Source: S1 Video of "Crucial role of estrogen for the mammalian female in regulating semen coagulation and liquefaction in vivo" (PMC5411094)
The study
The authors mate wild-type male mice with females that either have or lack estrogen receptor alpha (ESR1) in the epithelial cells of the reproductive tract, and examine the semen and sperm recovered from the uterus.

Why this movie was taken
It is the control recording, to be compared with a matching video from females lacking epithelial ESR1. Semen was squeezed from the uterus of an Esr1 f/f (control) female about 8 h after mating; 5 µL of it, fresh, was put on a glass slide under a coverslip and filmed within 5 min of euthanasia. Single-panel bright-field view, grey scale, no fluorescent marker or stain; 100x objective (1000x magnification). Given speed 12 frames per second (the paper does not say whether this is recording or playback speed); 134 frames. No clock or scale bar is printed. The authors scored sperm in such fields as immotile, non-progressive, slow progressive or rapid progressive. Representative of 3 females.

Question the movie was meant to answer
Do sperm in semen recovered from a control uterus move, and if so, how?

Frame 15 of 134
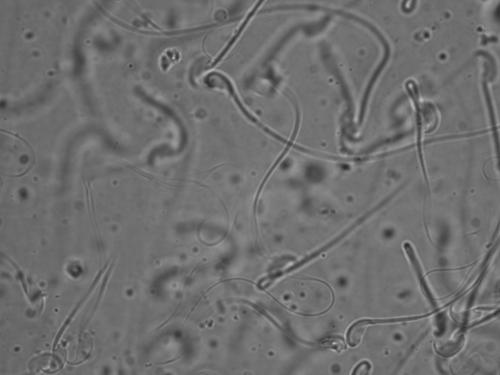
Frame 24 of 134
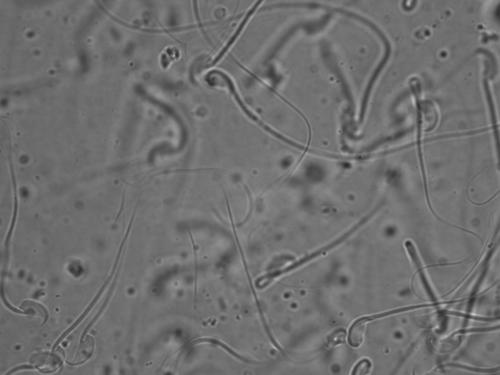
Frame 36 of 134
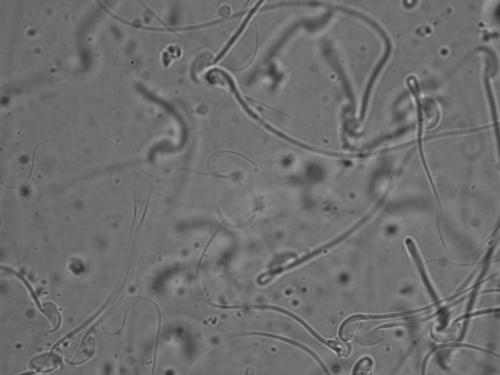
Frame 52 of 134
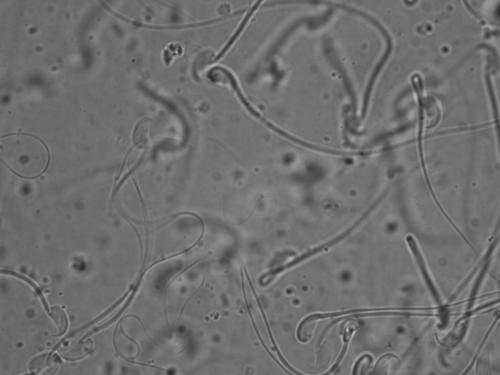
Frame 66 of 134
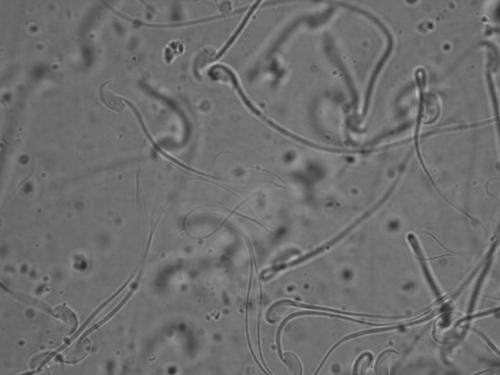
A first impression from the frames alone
A bent-necked sperm is parked for about 30 frames, then starts steady bend-first travel as another sperm arrives alongside. Seen: the bend stays at the same place from frame 2 to about frame 32, touching or nearly touching the lower-centre sperm's head. It starts to move between frames 32 and 35, then travels at a nearly constant rate to about frame 62. At frame 32 a second hooked head has just appeared beside its flagellum, and its own tail had begun lifting by frame 24. The notes describe the travel but not this sharp onset, which makes it a third release in the clip. Inference: contact, pulling or fluid forcing from the arriving sperm may have freed a stuck partner. Its own rising tail bend could explain the release equally well.

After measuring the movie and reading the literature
Stuck mouse sperm restarts in crowded semen
One hook-headed mouse sperm sat still against another sperm's head for about 30 frames and then crept off head first just as a third sperm swung past, but in so crowded a drop this single coincidence cannot show that the neighbour freed it.

What could not be tested comes first. One cell supplies every release here, 2 restarts in all, so release rates with and without a neighbour cannot be compared, and adhesion to the glass was never visible. Cause is therefore open.

The event itself is seen. After removal of drift, the hooked sperm at lower right stays within about 3 px for frames 4-31, leaves that range by frame 33 and travels at about 2.5 px per frame from 36 to 61. A possible frame gap at 32-33 falls exactly on the onset, so its sharpness is not safe.

Two details of the first report change. The hook is probably an ordinary falciform head seen obliquely, so travel is head first (inference). And the companion arrives earlier: its head enters by about frame 10, overlaps the parked shaft at 13-17, dives below focus and re-emerges at 26-29. The shaft, still until 16, is displaced by about 8 px by frame 30 and back by 36. The stated refutation, movement before contact, did not occur.

Yet the cause is not isolated. The facing sperm's head, against the hook from the start, dips to its lowest position at 31-36, and the hook slides over it. Contact, a clearing jam and the cell's own effort all fit.

The second parking, frames 94-109, ends at 110-118 with no head beside it. I first took this as evidence against a partner, but a wide view shows another flagellum near its tail at about 103-113, so it does not discriminate. Against a general freeing effect, 3 of 3 immobile cells measured were crossed repeatedly and never travelled; they may be dead, so the control is weak. Crossings are so frequent that a coincidence with release is expected. In the mutant movie, 0 of 1 clear repeats: one hooked sperm speeds up gradually.

The source paper plots only motility classes (Fig 1J); its two supplements are an aquaporin microarray and primers. The nearest paper opened, PMC4440731, reports that most ejaculated mouse sperm stick to glass by the head and that freed ones re-adhere briefly. PMC11584178 describes hooks as anchors and clustered, synchronized sperm in uterus; PMC9019019 describes release by hyperactivation in pig.

I judge this a stick-and-release or jam-clearing event of a known kind, about 65% likely. What remains new is one release coinciding with one passing sperm, at about 15%.

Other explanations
1. The passing sperm freed it. For: shaft lifts from f17 as the companion's head crosses; flagella touch f27-32; release coincides with its swing; shafts then run parallel to about f64. At the second restart another sperm's flagellum lies near or across the distal tail at about f103-113, and the tail changes shape from f103-106, so a neighbour is not excluded there either. Against: about 16-20 frames of first contact without release. As a weak negative control, 3 of 3 immobile cells whose shafts were measured were crossed repeatedly (8-21 change episodes per sample point) and were never seen to travel; they may be dead, and overlap in projection is not proof of touch. Sole trigger about 20%, contributor about 45%.
2. Head-on jam clears as the facing head dips. For: dip starts f31, just before release, reaching its lowest position to date. Against: the hook may have pushed that head down. About 30%.
3. The sperm's own beat frees it. For: tail shape changes before the second restart. Against: no beat seen in its shaft before f17, and at f103-106 a neighbour could have moved the tail. About 25%.
4. Drift or splice as the whole account: under 5%.
1-3 overlap and do not sum to 100%.

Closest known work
Nearest, PMC4440731 (opened): ejaculated mouse sperm adhere to glass by the head continuously or intermittently (74.8%), and freed sperm often re-adhere briefly. Same: ejaculated mouse sperm from uterus, glass, stick-release-restick. Differs: diluted in medium; no neighbour-timed release in the passages read. Left as new: only the coincidence of one release with a passing sperm.
PMC11584178 (opened): mouse sperm hook as anchor, unidirectional clusters and synchronized beating in uterus, no trains. Differs: epithelium in tissue; no release timed to an arrival in the passages read.
PMC9019019 (opened): hyperactivation suffices to release pig sperm from oviduct glycans. Differs: species, chemistry, no neighbours.
Listings only, not opened: PMC5134015, PMC8471468 and PMC1764683.

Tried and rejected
- Phase correlation for drift returned a constant; replaced by template tracking of marks.
- Bright-spot tracking of the facing head jumped to the seam; replaced by template matching with overlay.
- Companion neck tracking failed after f31; read by eye.
- Shaft at x=420 jumps between crossing flagella after about f26; only x=380 to f36 used.
- Long hook track lost after about f76; second parking tracked separately, valid about f93-116.
- My first reading that the second restart had no neighbour was wrong or at least too strong: a wide view shows another flagellum near its tail.
- Immobile-cell control: the 'upper hook' points missed the cell and are discarded, leaving 3 cells. Ranges of 2-9 px include matching jumps and residual drift; crossing counts are threshold episodes near the shaft, not confirmed touches.
- Release rates with and without arrivals: cannot be run, too few events.

